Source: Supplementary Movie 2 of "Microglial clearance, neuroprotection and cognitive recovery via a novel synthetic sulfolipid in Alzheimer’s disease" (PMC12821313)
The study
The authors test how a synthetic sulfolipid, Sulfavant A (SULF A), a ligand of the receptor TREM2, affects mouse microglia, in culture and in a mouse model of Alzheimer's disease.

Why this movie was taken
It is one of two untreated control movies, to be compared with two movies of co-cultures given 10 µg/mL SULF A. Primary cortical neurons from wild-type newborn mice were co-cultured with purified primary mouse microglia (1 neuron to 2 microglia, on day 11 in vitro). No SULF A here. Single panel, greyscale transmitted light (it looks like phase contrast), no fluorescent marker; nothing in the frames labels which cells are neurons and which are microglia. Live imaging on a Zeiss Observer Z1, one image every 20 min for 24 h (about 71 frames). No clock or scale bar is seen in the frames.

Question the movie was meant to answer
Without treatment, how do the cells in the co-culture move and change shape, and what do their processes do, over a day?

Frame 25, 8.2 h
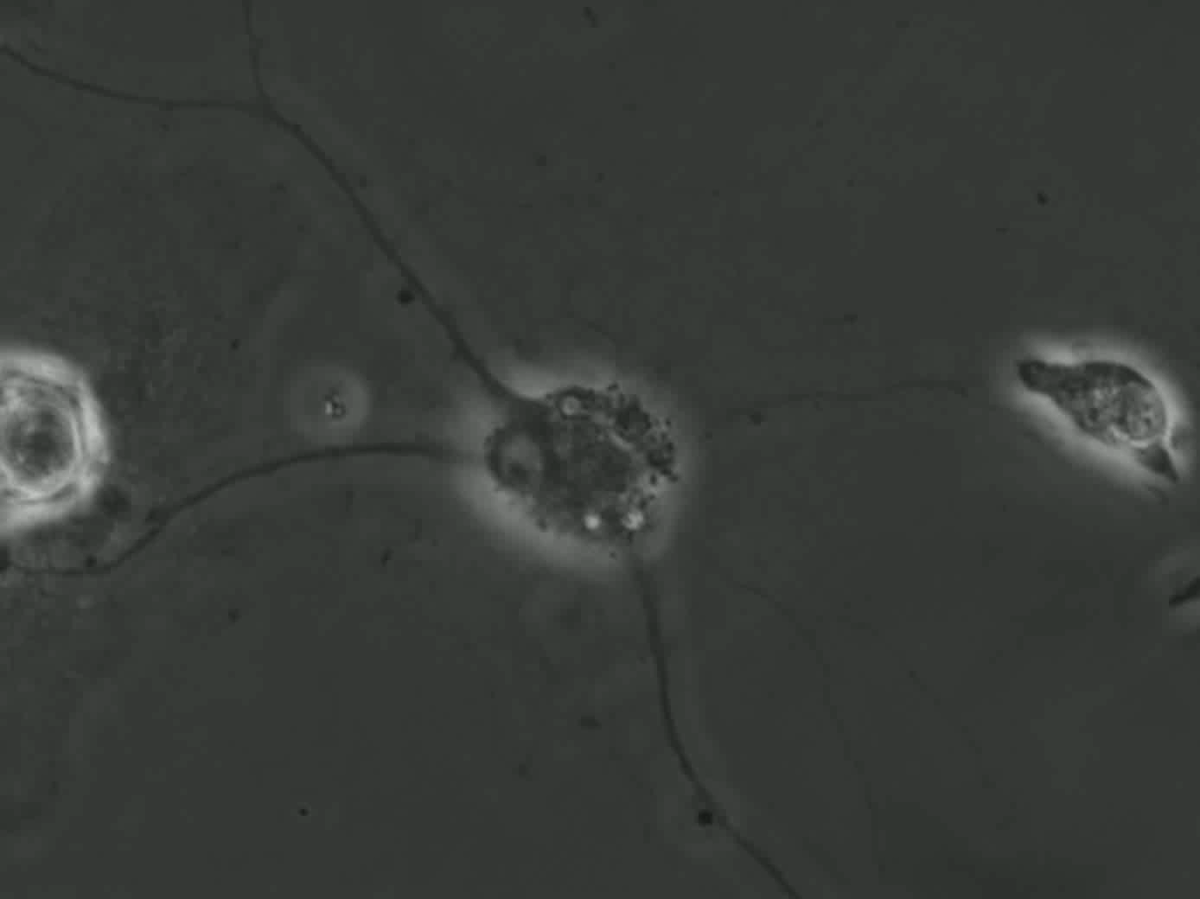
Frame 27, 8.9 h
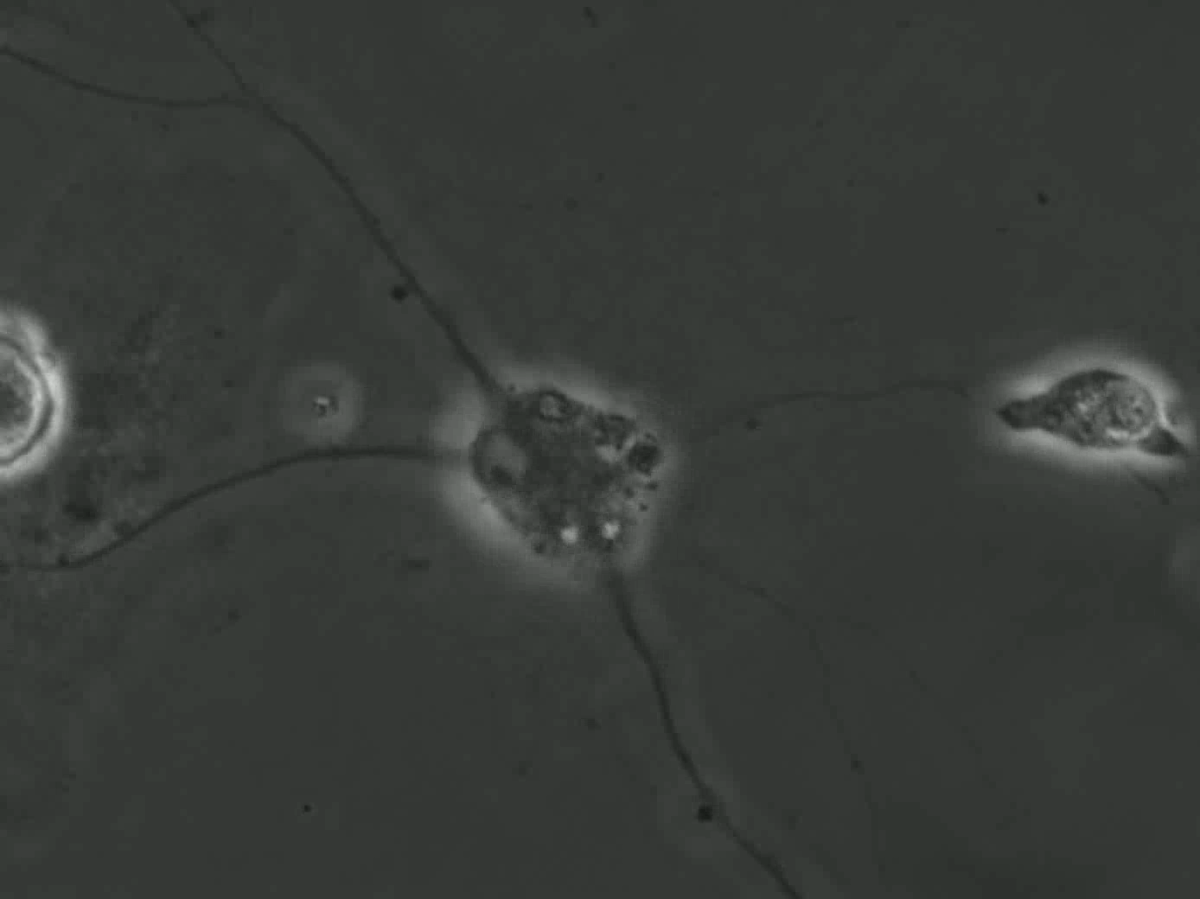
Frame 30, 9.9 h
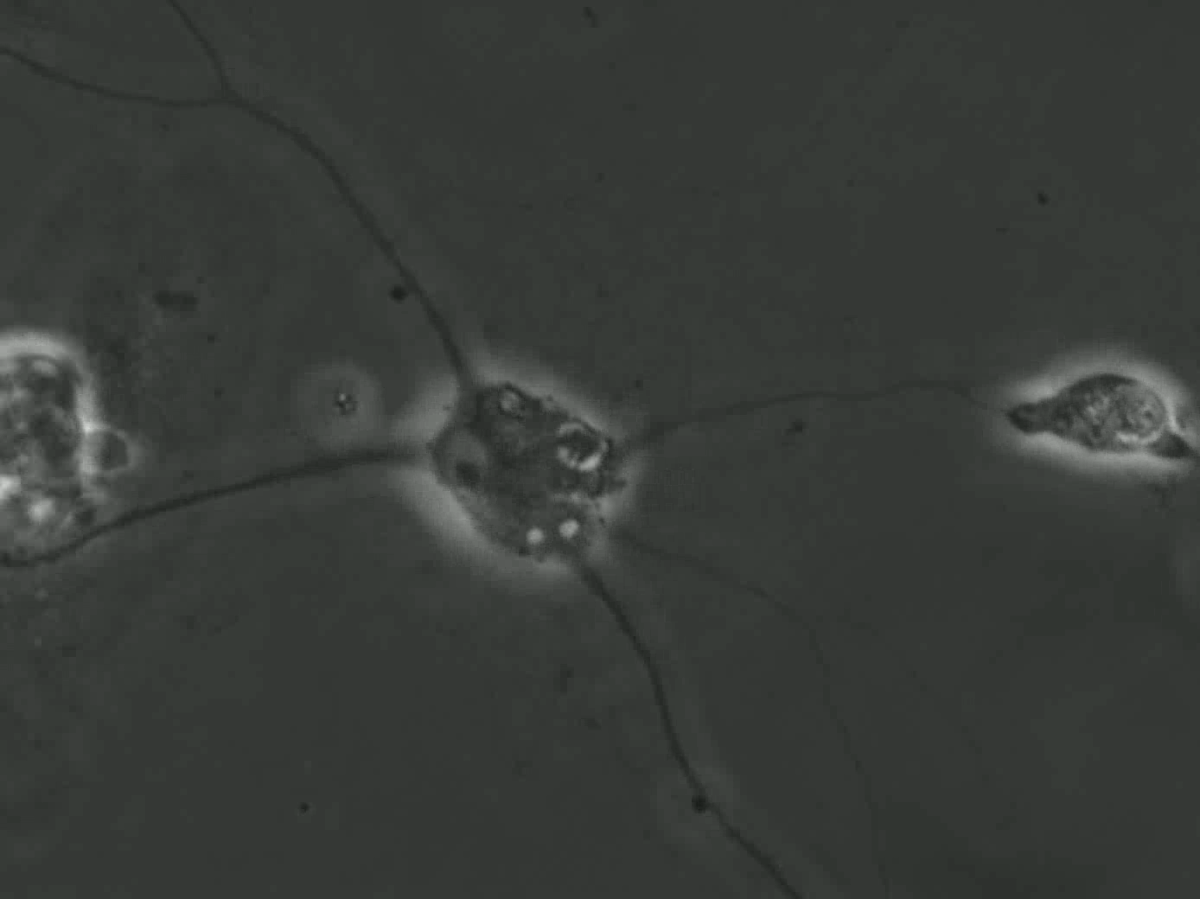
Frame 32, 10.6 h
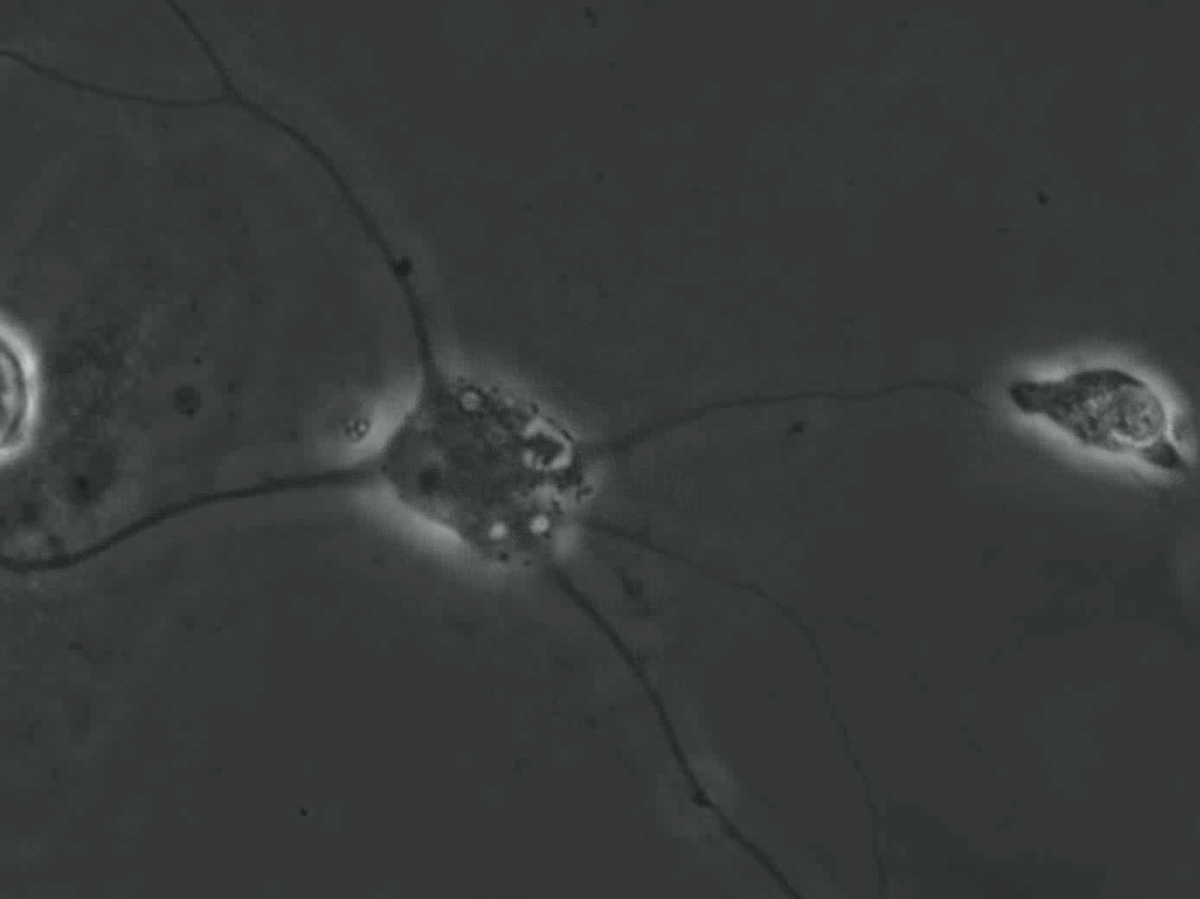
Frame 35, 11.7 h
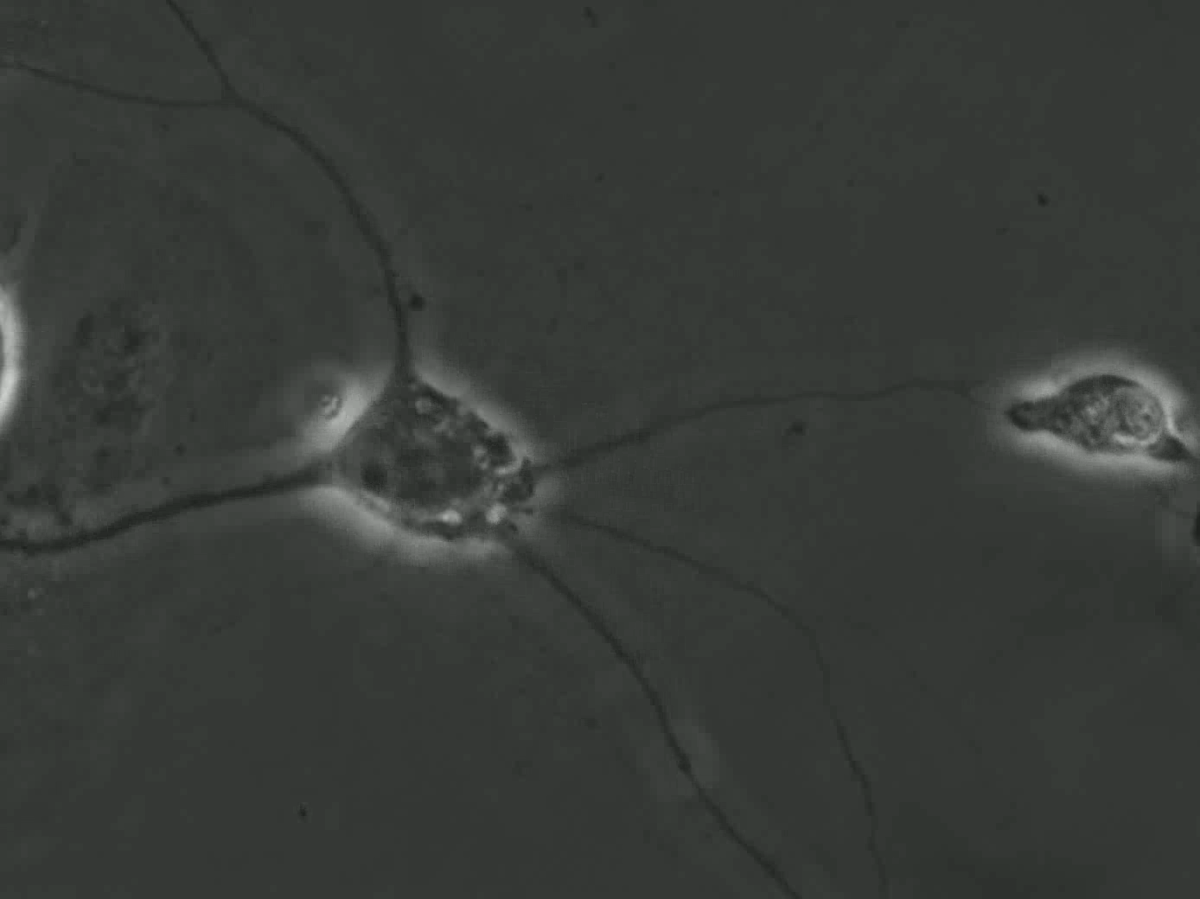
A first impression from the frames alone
The multipolar cell becomes nearly bipolar as its process bases merge at both poles. Seen: at the start, the processes leave the body at separate points. From about 11 h the body moves away from three anchored trailing processes. By 17-24 h these fan out from one shared stalk whose branch point lies outside the body. At the leading side, the trunk base sweeps toward the base of the outgrowing process (17.1-19.9 h), until both emerge from almost one corner. The notes describe each part but not the change in overall polarity. Inference: the arbor is being re-rooted. Somal movement may turn several primary processes into branches of one process, by drawing out a common stem or zippering neighbouring bases. Other neurons are known to form stems by displacing the soma, but a multipolar cell remodelling this way within a day, in an 11-day culture, deserves a closer look. Alternative: the processes overlap or fasciculate without sharing cytoplasm.

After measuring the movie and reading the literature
Separate neuron branches gather onto a shared stalk
In one unlabelled, neuron-like cell filmed for a day, separately rooted processes gathered at one rear stalk and one front corner, and neighbouring processes also closed up in two of three sister films, but whether they truly fused into one branch could not be tested.

First, what could not be tested: no label shows whether the merged processes share cytoplasm, which is the axon, or that the cell is a neuron. Fusion was shown in 0 of 4 cells.

A neuron is usually described by how many processes leave its body. In this control movie that number changes, at least to the eye, within a day. Five processes leave separate points of a rounded body at the start. From about 5 to 18.5 h the rear edge withdraws some 320 px, about 60 um, in a steady field. The upper and middle rear shafts stay 46-53 px apart at a fixed column until about 22 h. Their roots slide to one corner, and a stalk 15-20 um long then links the body to a fork. The two front roots close from about 120 px to about 10 px by eye. The observation is real, though withdrawal starts earlier than the reader said.

Body withdrawal from largely anchored shafts is the main geometry, but not all of it. After frame 57 the gap nearer the body falls from 39 to 18 px while the rear edge no longer recedes, and the fork drifts about 20-25 px outward. The thin lower process also shifts. So late fork closure adds to the stalk. The middle process fades where it joins, which leaves a bundle possible. Forces are inferred.

Root merging appears in 3 of 4 movies: both untreated fields and one of two treated ones. In MOESM5 two separate roots become one stem as the fork moves about 34 um in about 8 h, although the shafts also move sideways. In MOESM3 the body seems to fill the wedge, but stage drift could not be checked there. MOESM6 shows a stable, pre-existing fork. Becoming nearly bipolar was seen in 1 of 4 cells. With one cell per field nothing follows about SULF A.

The passages read do not report this. Fig. 2C shows only the end state and outlines another cell.

The nearest opened paper, PMC11536041, derives a shared stem from one precursor neurite. Axon zippering is known from PMC5478281. What is left as new is the gathering of existing roots in older cultures, as geometry. I score it a new case of a known kind. Sparse membrane labelling with an axon initial segment marker would decide.

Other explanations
1) Side-by-side bundle without shared cytoplasm. For: weak join in the main cell; axon shaft zippering is documented (PMC5478281). Against: in MOESM3 the body appears to fill the wedge; in MOESM5 two troughs at y=600 (23.5 and 21.3, f26) become one main trough (32.2, f36), though at y=640 two remain at f36. About 45% in the main cell.
2) Projection or focus effect. For: the halo can hide roots. Against: the Methods use one middle plane of a 6 um stack and the stalk stays clear of the halo for 5-7 h. About 5-10%.
3) The upper process is the main shaft and the others only lie across it. For: weak joins. About 15%, overlapping with 1.
4) The central cell is not a neuron, or is overlain by a microglial cell. For: unlabelled, granular, about 27-35 um across early. Against: long thin processes; Fig. 2C outlines the other cell as microglia. About 15-20%.
5) SULF A effect: not supported; seen in 2 of 2 untreated and 1 of 2 treated fields, too few to compare.

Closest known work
Nearest opened: PMC11536041 (passages), DIV0-5 time-lapse of hippocampal neurons forming axon-carrying dendrites. Same: a shared stem carrying more than one process. Differs: the stem comes from one precursor neurite by collateral (about 80%) or bifurcation (about 20%), at about DIV1.5. Left as new: existing separate roots gathering onto a stalk within hours at about DIV12, as geometry only.
PMC5478281 (passages): axon shafts zipper through adhesion against tension, moving the fork. Same: Y geometry and moving vertex. Differs: separate axons of olfactory explants, not a cell's own roots.
PMC9159749 (opened): an axon may leave a dendrite or co-join with one at the soma; formation mechanisms remain to be explored. Static tissue.
PMC4844105, PMC5472699 (abstracts only): multipolar-to-bipolar change in embryonic migrating cortical neurons.
Stem formation by soma displacement in other neurons is recalled only; searches gave no direct match.

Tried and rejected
Body centroid after frame 37 (segmentation leaked into halo). Least-cost paths at frames 36-46, which ran along the body edge; the lower-process joins from the same paths were also unstable. Automatic fork tracking gave other pairs of troughs in MOESM5 at frames 40 and 50-71 and hit the window top or did not advance at frames 1-16; in MOESM3 it failed at frames 36-50, 71 and 73. These values do not show the smooth advance and were set aside after looking at the frames, so the fork rates rest on the middle stretch only. Phase-correlation drift was unreliable in MOESM3 throughout and in MOESM5 after frame 21; a fixed debris dot covers MOESM5 to frame 36, nothing covers MOESM3. Ten literature searches, open-access titles and abstracts only.

